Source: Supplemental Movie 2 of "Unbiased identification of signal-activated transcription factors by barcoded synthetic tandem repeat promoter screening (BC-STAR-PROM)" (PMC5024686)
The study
The authors built a library of luciferase reporters driven by synthetic promoters (tandem repeats of random DNA) to find transcription factors that respond to a signal, here drugs that disturb actin or microtubules. They then filmed single living cells to follow reporter activity during the cell division cycle.

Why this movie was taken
Human U2OS cells were transiently transfected 24 h earlier with plasmid 309, used as the control reporter for comparison with another plasmid filmed the same way. No drug is described for this recording. Cells were seeded at low density in medium with 20% serum. Single panel: grey is bright-field; red is luciferase bioluminescence, so it reports reporter expression (the paper states this colour for a related figure). Olympus LV200 microscope, 20x objective, one frame every 15 min, about 54 h. No clock or scale bar is visible in the two frames checked; the delay between seeding and the first frame is not certain.

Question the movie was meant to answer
How does luciferase signal from this control plasmid behave over time in individual cells, including between one division and the next?

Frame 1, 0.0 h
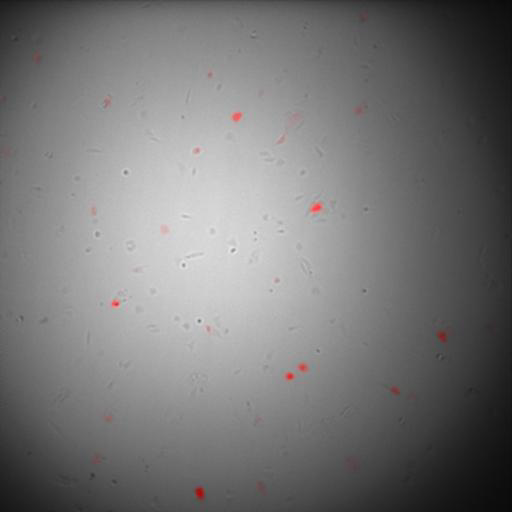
These are human U2OS osteosarcoma cells, sparsely seeded, and only some of them carry enough working plasmid 309 to glow. In such a cell, RNA polymerase II transcribes the luciferase gene from the plasmid, and the enzyme made from that mRNA oxidises luciferin, emitting light. Because luciferase generally turns over within hours in mammalian cells, its light tends to follow recent synthesis, although substrate, oxygen and, for firefly-type enzymes, ATP also matter. Transiently transfected plasmids usually do not replicate and are shared out at division, so output per cell should fall over generations even with a constant promoter. The movie asks whether this control reporter simply drifts or instead rises and falls at a set point between divisions.

At the start, expression is already very uneven: a handful of cells glow strongly, perhaps twenty more are faint, and most show no detectable light. Unequal plasmid uptake probably explains much of this, with differences in cell state adding to it. Many cells are elongated and attached, while a few compact, refractile ones could be mitotic, poorly attached or dying. Two bright neighbours may be recent sisters, but one frame cannot establish their lineage or any cell's cycle phase.

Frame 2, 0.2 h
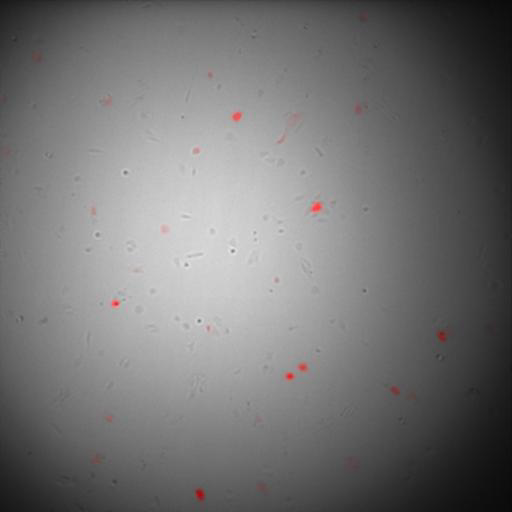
Reporter output is essentially steady over this quarter hour: the same bright cells and the same faint ones still glow, none clearly switches on or off, and none visibly divides. That fits the chemistry, since a cell's light reflects a pool of luciferase built up over hours, and 15 minutes of altered transcription would barely change it. The persistence of each cell's rank also suggests that the unevenness between cells is a lasting difference, probably in plasmid dose, rather than moment-to-moment noise.

Cell shape changes faster. One faintly glowing spindle-shaped cell becomes narrower and more curved, and another dim cell's light looks more spread out, probably because actin-driven protrusion and retraction redistribute cytoplasm containing the enzyme. Thinning or spreading can therefore alter local brightness without altering expression. The two bright neighbours remain compact and keep their spacing, which neither supports nor rules out their being sisters.

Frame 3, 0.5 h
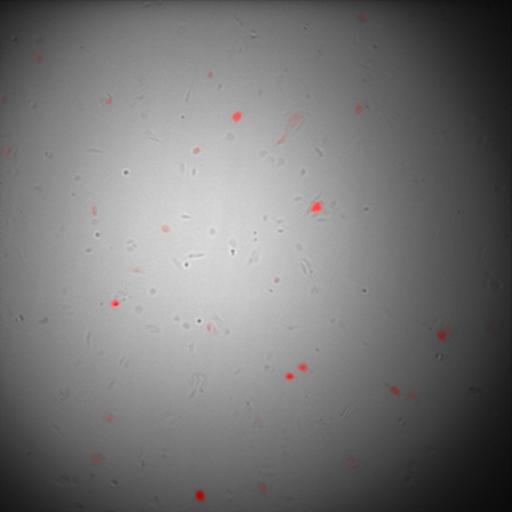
Luciferase output again holds nearly steady: the same cells glow in about the same rank, and no division is visible. Half an hour is probably still too short for a change in transcription to shift the accumulated enzyme pool much.

The cells' actomyosin and adhesions are probably what act on this timescale. A faint cell's diffuse light gathers into a smaller, stronger patch, as expected if its cytoplasm draws together and the same enzyme lies in a thicker layer; a quick rise in expression is less likely. The curved, spindle-shaped glowing cell straightens, so its earlier bend was reversible. An unlabelled cell also lengthens from a compact oval into a thin spindle, showing that shape change does not depend on reporter expression.

One strongly glowing cell goes from slightly elongated to rounder. That could be early mitotic rounding or ordinary retraction, and only a later split into two daughters would identify mitosis.

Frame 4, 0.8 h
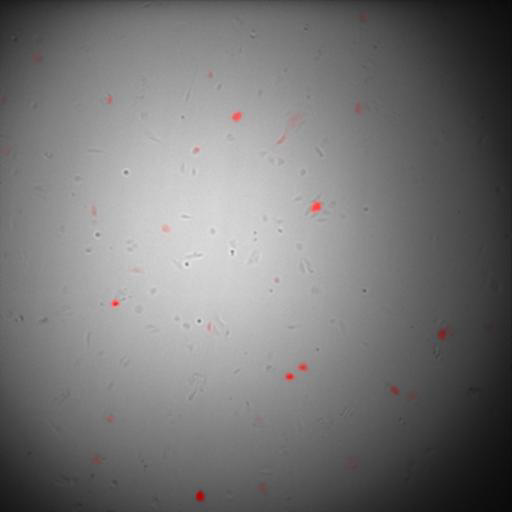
Luciferase output stays essentially level: the same cells glow in much the same order, and none clearly switches on, switches off or divides. With under an hour recorded, this still cannot separate constant transcription from a slow change buffered by enzyme already made. None of the strongly glowing cells has split in two, so the rounding noted earlier remains unexplained; mitosis often takes about an hour in cultured human cells, so it is not yet excluded.

The cells keep remodelling their shape. The faintly glowing spindle-shaped cell narrows and bends again after straightening, which fits repeated, reversible shifts in protrusion and contraction, while the diffuse glow beside it persists. Near the bright cell toward the right edge, a compact unlabelled cell extends into a longer form, probably by spreading and strengthening its adhesions. That makes death an unlikely explanation for this cell's earlier compact shape, though re-spreading after an earlier division remains possible.

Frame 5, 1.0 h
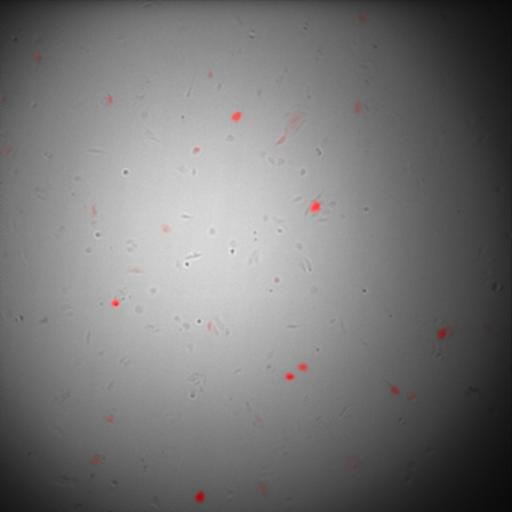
Luciferase slowly accumulates: light summed over all cells has crept up by about a tenth in the first hour, while bright and faint cells keep their ranking and none of the glowing cells has split. Synthesis probably still outpaces turnover, or luciferin is still equilibrating across membranes. An hour covers only a small part of a cell cycle and says little about cycle dependence.

Adhesion and contractility are still changing faster than expression. The diffuse glowing cell now stretches toward the spindle-shaped one, so their light forms an almost continuous band. This probably reflects protrusion and contact, although two parts of one long cell remain possible.

Unlabelled cells retract at the same time. One in the lower cluster changes from elongated to round and refractile, and a rod-like cell below the glowing pair becomes shorter and curved. Mitotic rounding could explain the first, but only division would show it. The cell beside the bright one near the right edge becomes compact again, so its earlier lengthening was not lasting spreading.

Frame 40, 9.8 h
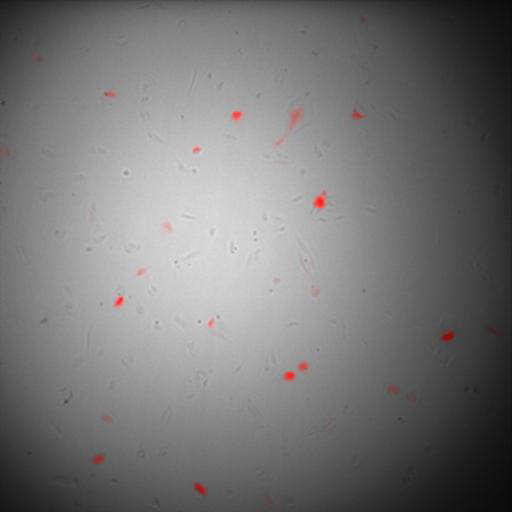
Nearly nine hours is long enough for luciferase synthesis and turnover to reset the enzyme pool, and most glowing cells now emit more: light summed over the field is more than half again what it was at 1.0 h. The strongest cell and the larger member of the bright pair each gain about 60%, while faint cells in the upper field, left of centre and near the lower left rise two- to sixfold, and a few cells in the central cluster become visible. A few dim cells fade, and one of two neighbours at lower right dims modestly. So widespread a rise suggests a shared cause: reporter still accumulating after transfection, or luciferin still equilibrating. In U2OS cells with constitutive firefly luciferase, light fluctuates for about the first 12 h in luciferin [PMC5117186].

Unlabelled cells are dividing. The one that rounded in the lower cluster cleaves at 1.5 h, half an hour after rounding, and another at left rounds at 3.8 h and cleaves at 4.5 h. The strongest glowing cells stay single, so the early rounding of one was retraction. The merged upper glow is now two bodies joined by a thin neck, favouring two touching cells.

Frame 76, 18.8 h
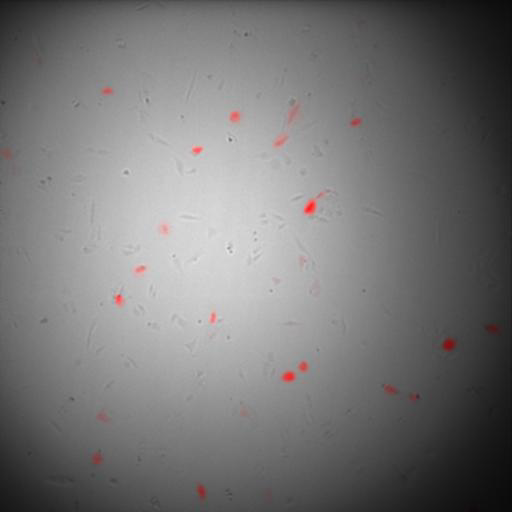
Reporter output now levels off: summed light climbs little after about 13 h, as some cells still gain while others begin to lose. Light rises in the cell at the far right edge, in dim cells left of centre and in the small cell below the bright upper one, while the bright upper cell and one at lower left dim. The upper cell also broadens, so spreading may explain part of its loss.

Glowing cells do divide in this interval. A faint cell to the lower right of the central cluster rounds up at about 14 to 15 h and cleaves at 16.5 h; its light drops sharply as the daughters flatten and is only starting to recover at 18.8 h. The far-right-edge cell also rounds abruptly at 15.8 h and spreads out wider over the next hours, probably after dividing, with little change in total light. These two show no common jump at mitosis.

The two upper bodies draw apart without rounding or cleavage, so they are probably two cells that had been touching. The strongest cell has moved and trails a thin glowing tail, as expected when a migrating cell's rear is slow to release. It, the upper cell and the bright pair remain undivided.

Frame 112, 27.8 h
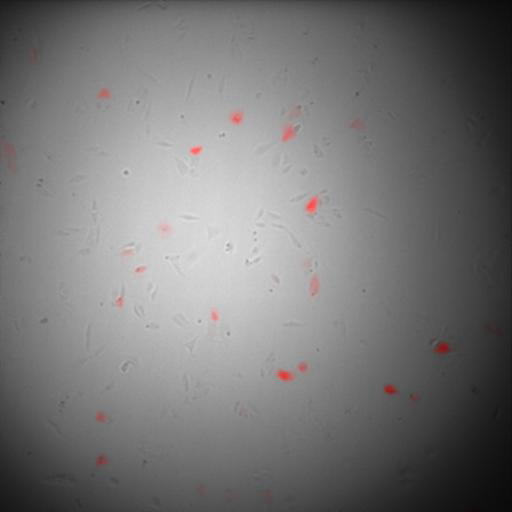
Summed luciferase output has just passed its peak, slipping by roughly a seventh in the last few hours, while single cells move in both directions. The most striking rise follows a division: in the faint cell that cleaved at 16.5 h, light returns from about 19 h and by 25 h is about four times its earlier maximum, over one elongated body. In U2OS cells a transfected plasmid gave detectable protein 2 to 5 h after chromosome segregation, as DNA enters the re-forming nucleus [PMC8776997], so late nuclear entry may explain this; recovery of expression after mitosis is an alternative.

Other gains have no such prelude. One cell of the lower-right pair strengthens while its neighbour stays dim, and a new glow appears left of centre. The upper-right, far-right-edge and bottom cells lose most of their light at least 52 h after transfection, without a cleavage that would dilute it in this interval. The weak second patch beside the bottom cell belongs to a separate cell already there, not a new daughter.

The two long upper bodies now differ, one broad and bright, the other barely glowing, as expected of separate cells. The strongest cell has lost its glowing tail and over a quarter of its light. Neither it nor the bright pair has divided.

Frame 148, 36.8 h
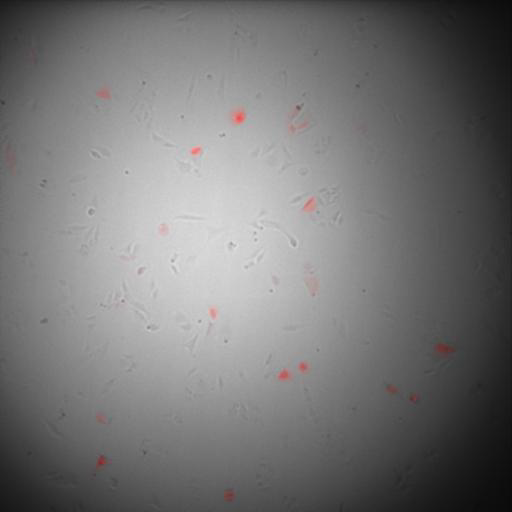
Reporter output now falls in most glowing cells, and their summed light drops by over 40% in nine hours, at least 61 h after transfection. Light weakens in the bright cell beside the right-central cluster, in the larger member of the close lower pair and in several cells at left, some almost to nothing. The right-central cell and both members of the pair have not divided, so dilution between daughters cannot explain their loss; plasmid degradation, silencing or declining cell health may, and gradual substrate loss is plausible as a partial cause. It cannot be the whole story: the upper-central cell brightens, a second bottom cell lights up as the original one vanishes, and the lower-right neighbours converge as one dims sharply.

Two glowing cells divide here. The recently lit cell left of centre rounds, then cleaves at 30.2 h, with little change in total light around the split and a slow fade afterwards. The broad upper-right cell rounds from 34 h and cleaves at 34.8 h; it had already lost more than half its light, and its two daughters spread as thin, angled, faint strands. Neither shows a burst tied to mitosis.

Unlabelled cells also divide near the upper right (34.2 h) and lower left (32.2 h), so the growing numbers include proliferation. In the final hour one unlabelled spindle gathers into a rounded, refractile end with a tail, probably by contraction.

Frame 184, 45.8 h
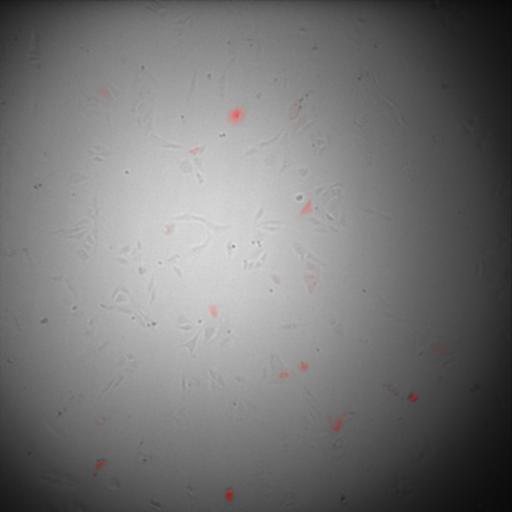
Reporter loss now dominates at least 70 h after transfection: most glowing cells dim, including the small cell below the bright upper-central one, the larger member of the lower pair and the far-right cell, which almost vanishes. Neither pair member has split, so division does not explain their unequal fading. Plasmid loss or silencing is probable, with enzyme turnover then removing the light.

Substrate or oxygen depletion still cannot be the whole cause, because the newer bottom cell brightens, one lower-right neighbour strengthens while the other nearly disappears, and a new cell lights up in the lower right-central field. An unlabelled cell cleaves at that same spot at about 38.3 h, and the glow first appears there at 42.0 h, so the new emitter is probably one of its daughters. Such a delay fits plasmid entering the nucleus as it re-forms after mitosis, reported to give expression 2 to 5 h later in U2OS cells [PMC8776997]. The upper-central cell stays brightest, though its glow is broader and weaker.

Beside the right-central glowing cell, an unlabelled cell becomes compact and refractile within the last hour. Mitotic entry or death would fit; its next shape should help decide. No cell divides while glowing in this interval.

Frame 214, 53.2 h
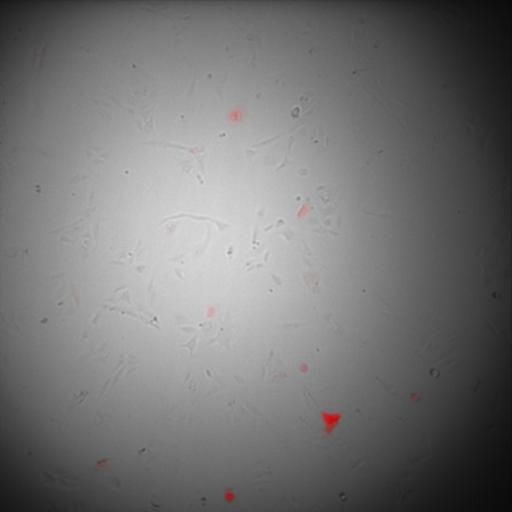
One cell now goes against the decline: luciferase builds up more than sixfold since 45.8 h in the cell that lit up late in the lower right-central field. Its light grows over a broad triangular body and is still rising, by roughly a sixth, in the final hour, so new synthesis explains it better than compaction. It alone now emits over half of the field's light, and summed output turns upward because of it. Enough luciferin and oxygen must remain to support this at least 77 h after transfection. Its onset a few hours after a cleavage at the same spot supports plasmid reaching the nucleus at mitosis, though the plasmid itself is not visible.

Most other cells keep fading, including the upper-central and right-central cells, the close lower pair and the lower-right neighbour that had strengthened. The newer bottom cell brightens further.

In the last hour, a barely glowing upper-right cell rounds from an elongated form, suggesting mitotic entry or retraction. The cell that turned refractile beside the right-central cell remains a small, dark, round body for about seven hours without re-spreading, which favours death. The control thus combines slow cell-specific change with late loss, without one response common to the divisions seen.

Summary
In transfected U2OS cells, plasmid 309 drives luciferase synthesis, and the light follows the balance of synthesis and turnover, subject to luciferin and oxygen. Expression was unequal from the start (0.0 h), probably through plasmid dose. Most cells then brightened together: summed light rose by about a tenth in the first hour, nearly doubled by 13 h, held a plateau to about 24 h, then fell to roughly a quarter of its peak by 45 h. The larger member of the close lower pair follows this course, doubling by about 19 h, staying high to 26 h and fading; its apparent step near 26.5 h in the kymograph is the cell shifting off the line, since its total light does not jump. The momentary dip at 13.0 h is a repeat of the first frame, not biology. Meanwhile unlabelled cells divided, and some glowing cells did too. By 53.2 h one late-onset triangular cell gave over half of the light.

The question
The movie answers partly. The control reporter shows a slow shared rise and fall with cell-specific timing, and no repeated pulses. Three glowing cells can be followed through cleavage, and a fourth probably divides. One (16.5 h) dims as it divides, then from about 19 h climbs to four times its earlier light; one at the far right edge (rounding at 15.8 h) changes little, then fades; one left of centre (30.2 h) changes little, then fades; the broad upper-right cell (34.8 h) was already fading and continues. They share no fixed response to mitosis, which is broadly compatible with the authors' description of this plasmid as constant through the cycle, but the 16.5 h cell is an exception. No glowing cell was followed from one division to the next, so a full cycle remains untested.

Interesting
1. Light can appear or surge a few hours after division: about 2.5 h after the 16.5 h cleavage, and 3.5 h after an unlabelled cell cleaved (38.3 h) where the late triangular cell lit up (42.0 h). In U2OS cells transfected plasmid is expressed 2 to 5 h after chromosome segregation, once DNA enters the re-forming nucleus [PMC8776997]. Late nuclear entry is therefore likely but unproven here; labelled plasmid with a nuclear marker would test it.

2. The strongest cell, the upper-central cell and both members of the lower pair never divided in 53 h, while unlabelled neighbours did. Heavy plasmid load, arrest or poor health could cause this. A FUCCI cycle reporter, viability dye and varied plasmid dose would separate these.

3. These undivided cells still lost light, the strongest about 85% of its peak, so dilution between daughters cannot be the cause. Plasmid degradation, silencing or failing health is likely; partial luciferin loss may add to it, but the upper-central cell peaks about ten hours later than most and new cells light up after 40 h. In U2OS cells with a stable constitutive luciferase, light settles to a plateau over one to two days at most luciferin doses [PMC5117186], which favours a plasmid-based cause. Adding fresh luciferin late, beside a stably integrated reporter, would test it.

